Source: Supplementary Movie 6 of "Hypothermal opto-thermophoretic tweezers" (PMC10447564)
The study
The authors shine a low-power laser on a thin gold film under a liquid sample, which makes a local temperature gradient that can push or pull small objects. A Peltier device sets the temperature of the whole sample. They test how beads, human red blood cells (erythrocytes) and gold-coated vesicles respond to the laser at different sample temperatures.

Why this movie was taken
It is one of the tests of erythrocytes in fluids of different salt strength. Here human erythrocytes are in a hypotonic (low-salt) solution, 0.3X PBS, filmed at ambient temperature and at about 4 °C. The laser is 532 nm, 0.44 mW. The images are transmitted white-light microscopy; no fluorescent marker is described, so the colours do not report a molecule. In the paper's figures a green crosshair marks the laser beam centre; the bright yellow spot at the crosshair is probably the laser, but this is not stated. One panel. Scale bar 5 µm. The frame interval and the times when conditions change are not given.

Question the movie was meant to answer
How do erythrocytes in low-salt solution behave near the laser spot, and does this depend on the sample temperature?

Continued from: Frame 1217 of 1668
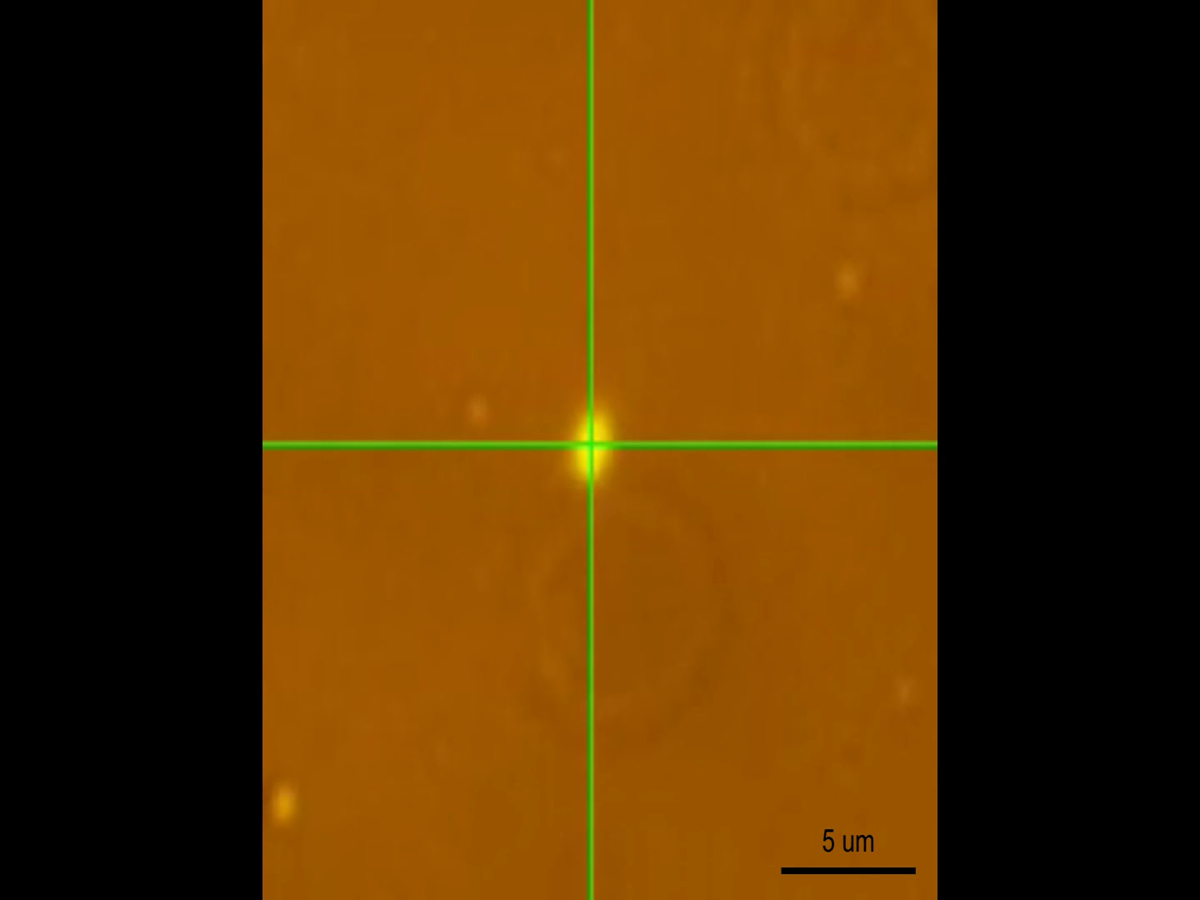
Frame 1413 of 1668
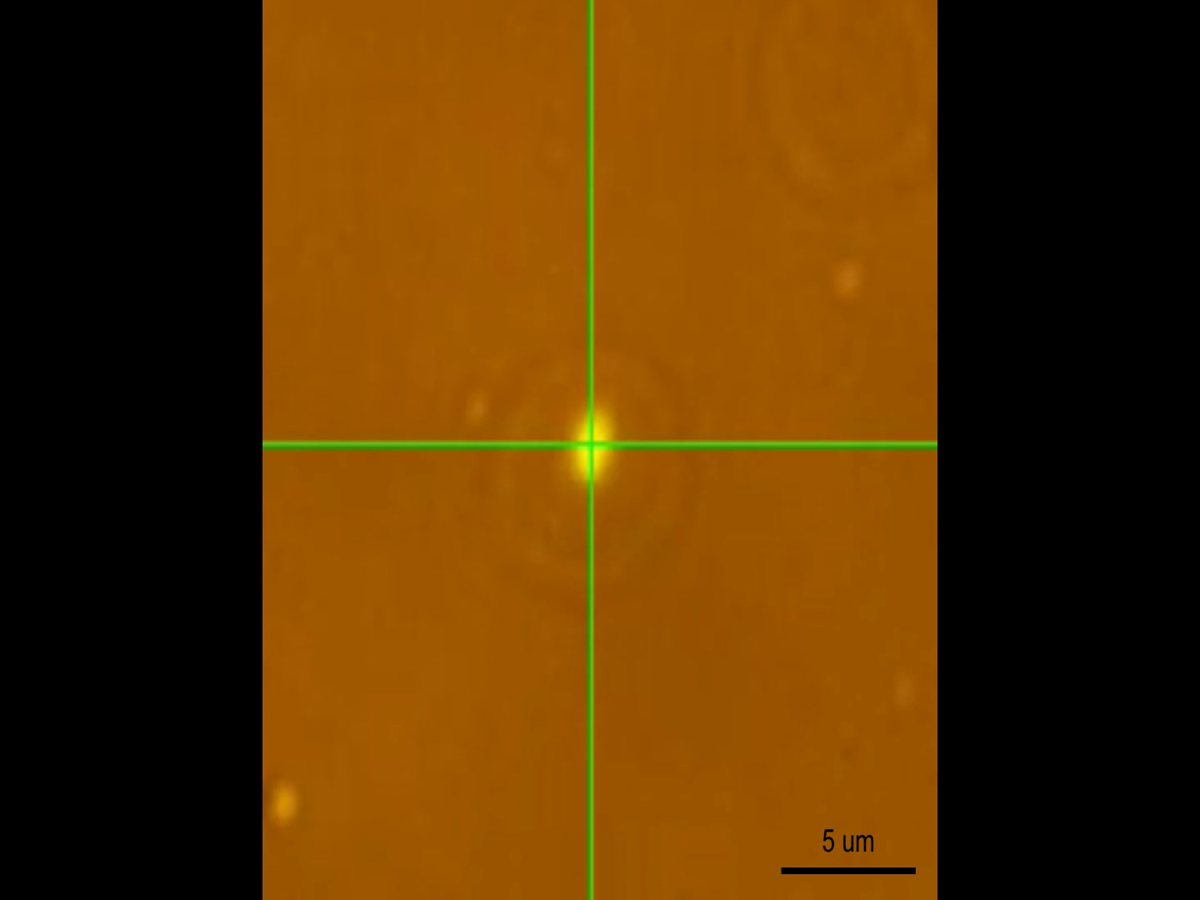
The erythrocyte completes its migration up the temperature gradient and is captured at the heated spot. From 4.6 µm it creeps to about 3.6 µm by frame 1315, then moves several times faster, reaching about 2.4 µm by frame 1348 and under 1 µm by frame 1380, where it stays through frame 1413. The specks remain in place and the distant cell shifts only about 0.5 µm, so drift or a broad current is unlikely. Speeding up near the heat meets the earlier prediction for attraction and makes diffusion alone a poor explanation.

The acceleration follows once the leading rim overlaps the heated spot. Probably more of the membrane then enters the steep part of the gradient, so thermo-osmotic slip strengthens, assisted perhaps by inward flow along the substrate. Once the cell straddles the spot, opposing pulls would nearly cancel, explaining the abrupt stop.

The outline keeps its size, so there is no sign of rupture; the altered rings probably reflect a small change in height or tilt. The 27 °C cell also slid to the beam but then changed height and left, so staying over the spot at a steady height is the test of trapping in the cold.

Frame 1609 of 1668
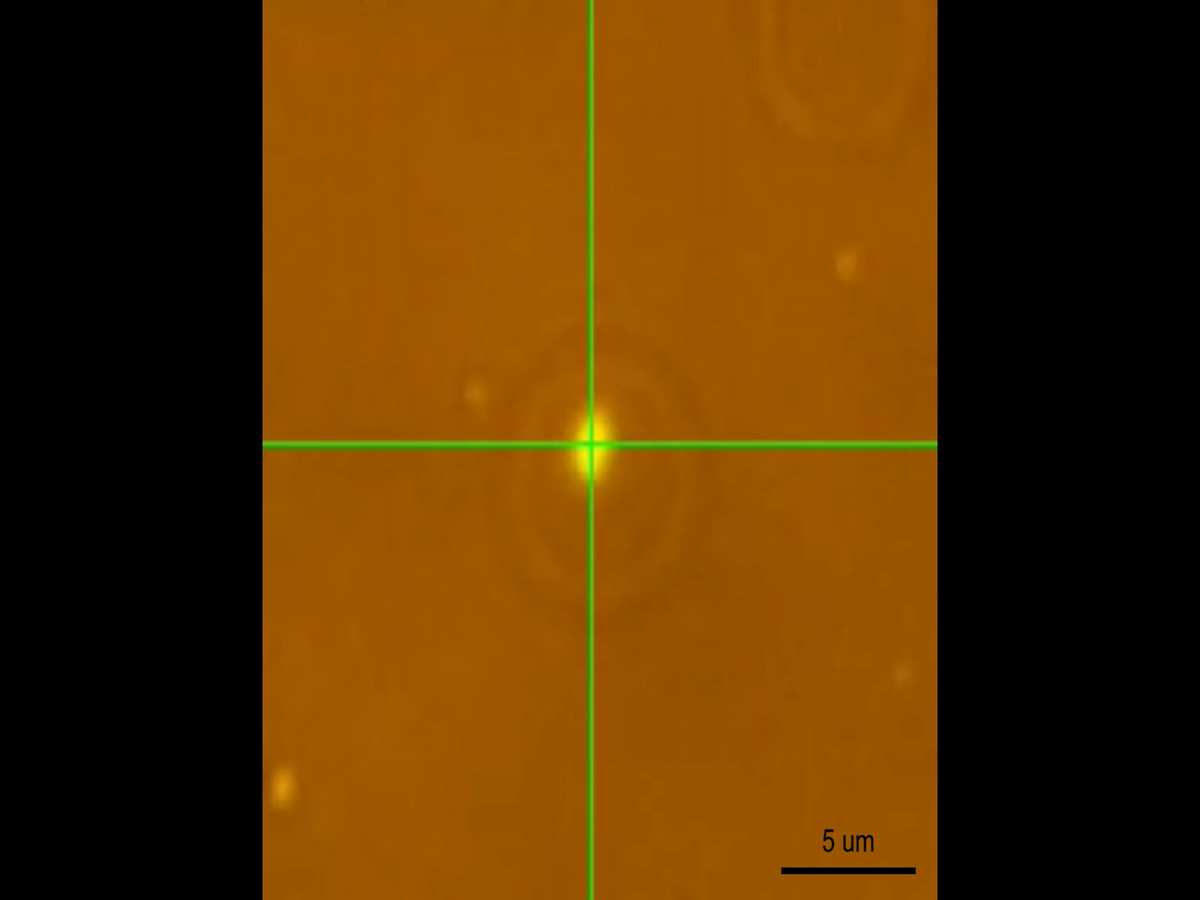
At nominal 4 °C, the erythrocyte stays trapped at the heated spot through frame 1609, its centre resting about 0.8–1 µm from the beam. The strongest evidence comes after frame 1544: all the specks shift together by about 0.45 µm, as substrate drift would produce, yet the cell stays with the laser. It is therefore probably not just stuck to the gold. A restoring pull presumably corrects each small displacement, as thermo-osmotic slip on the cooler side of the membrane outweighs that on the other.

The ring pattern hardly changes from about frame 1500, so the cell also keeps its height above the gold. This is the clearest difference from 27 °C, where the rings broadened as the cell left. The distant cell moves about 1 µm relative to the substrate, but mostly around the beam, ending only about 0.3–0.4 µm farther out than drift explains. It lies outside effective capture, and no common inward current gathers both cells.

The hold has lasted about 230 frames without escape. With one cell per condition and unknown frame intervals this supports steadier trapping in the cold without proving it. The outline remains intact, with an interior nearly matching the fluid, so the ghost-like membrane shows no rupture under heating.

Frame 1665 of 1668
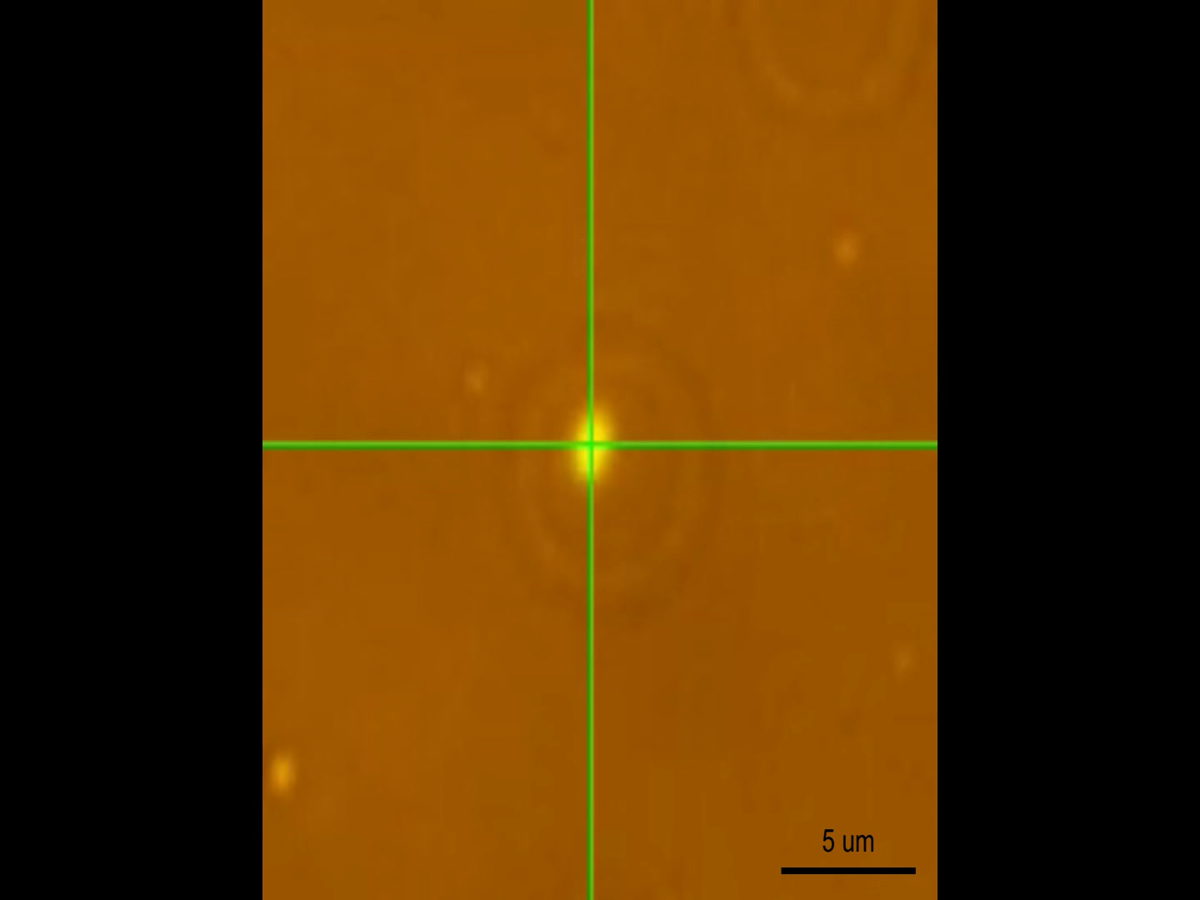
At nominal 4 °C, the heated spot still holds the erythrocyte as the recording ends, with its centre about 1 µm from the beam. The specks creep another 0.4 µm or so in one direction, while the cell shifts sideways by a few tenths of a micrometre that they do not share. This again suggests a membrane that is confined but free to move, though such faint rings make it weaker evidence than the earlier drift. The restoring pull is probably still thermo-osmotic slip along the charged surface.

The ring pattern is still unchanged, so the cell shows no lift-off. The distant cell remains uncaptured; apart from drift, it moves mostly around the beam and not clearly away from it. The trapped cell's outline persists, so the pale, ghost-like membrane shows no sign of collapse.

The cooled hold now spans about 285 frames without escape, whereas the 27 °C cell came over the spot, changed height and left. This favours stable attraction in the cold, but one cell per condition, different starting distances and no laser-off release leave the temperature effect suggestive.

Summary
Human erythrocytes in 0.3X PBS take up water and swell. These cells have faint rims, nearly round outlines and interiors close to the fluid, so they are probably haemoglobin-poor ghosts, although defocus could add to the paleness. Dilution alone does not settle this: 0.3X of a standard PBS would burst most cells (half lyse near 0.41% NaCl, PMC12920795), but the same study labels 0.5X as isotonic. Laser-heated gold warms one side of the cell; water and ions at its charged membrane then probably slip along it and move the cell.

The first section is labelled repulsion at 27 °C. An erythrocyte about 5 µm from the beam slides over the heated spot by about frame 220 and stays within about 1 µm of it to frame 391. From about 436 it broadens into concentric rings while the specks stay sharp, so it probably lifts off the gold, and it retreats to almost 5 µm by 701.

The second section is labelled trapping at 4 °C. An erythrocyte about 7.5 µm away at frame 825 creeps inward, speeds up after 1315 and is over the spot by 1380. It stays about 1 µm from the beam with unchanged rings to the end, while the specks drift by about 0.8 µm after 1544. Neither section shows further swelling or rupture.

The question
The movie answers partly. At nominal 4 °C, the low-salt erythrocyte moves toward heat and is held: frames 825–1413 show the approach, with the late acceleration expected of attraction, and 1413–1665 show a hold at steady height that resists substrate drift. At 27 °C the cell also comes in sideways (125–321), so sideways approach alone does not separate the two conditions. What differs is the outcome: the warm cell leaves its focal plane and then the beam (391–701). This fits repulsion from the hot surface after inflow along the substrate, though rising warm fluid or diffusion could contribute.

Cooling therefore seems to favour trapping. The comparison remains suggestive, because there is one tracked cell per condition, starting distances differ, frame intervals are unknown, and neither section has a laser-off control.

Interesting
First, the captured cell looks like a ghost (825–1665). If so, a membrane with little haemoglobin is enough for trapping, and surface charge and hydration matter more than contents. Confidence is low to moderate. Haemoglobin absorption imaging and a measured osmolality would test this, as would comparing intact cells with prepared ghosts in the same buffer, and sialidase treatment to lower surface charge.

Second, repulsion at 27 °C seems to act mainly upward: the rings broaden (about 436–562) before most of the sideways retreat. The same study's bead at 27 °C likewise comes to the beam and then goes out of focus near its axis, whereas the cold cell's rings stay constant (about 1500–1665). Confidence is moderate. Three-dimensional tracking of cell height, repeated with the laser off, would test it.

Third, other bodies do not follow the tracked cells. At 27 °C a blurred body moves about 2.5 µm toward the beam (424–604) while the cell leaves; at 4 °C a cell about 15 µm away moves mainly around the beam and is not gathered (1413–1665). Flow may differ with height and capture may have a limited range; diffusion is equally possible. Confidence is low. Tracking many cells and tracer beads at different distances and heights would map this.

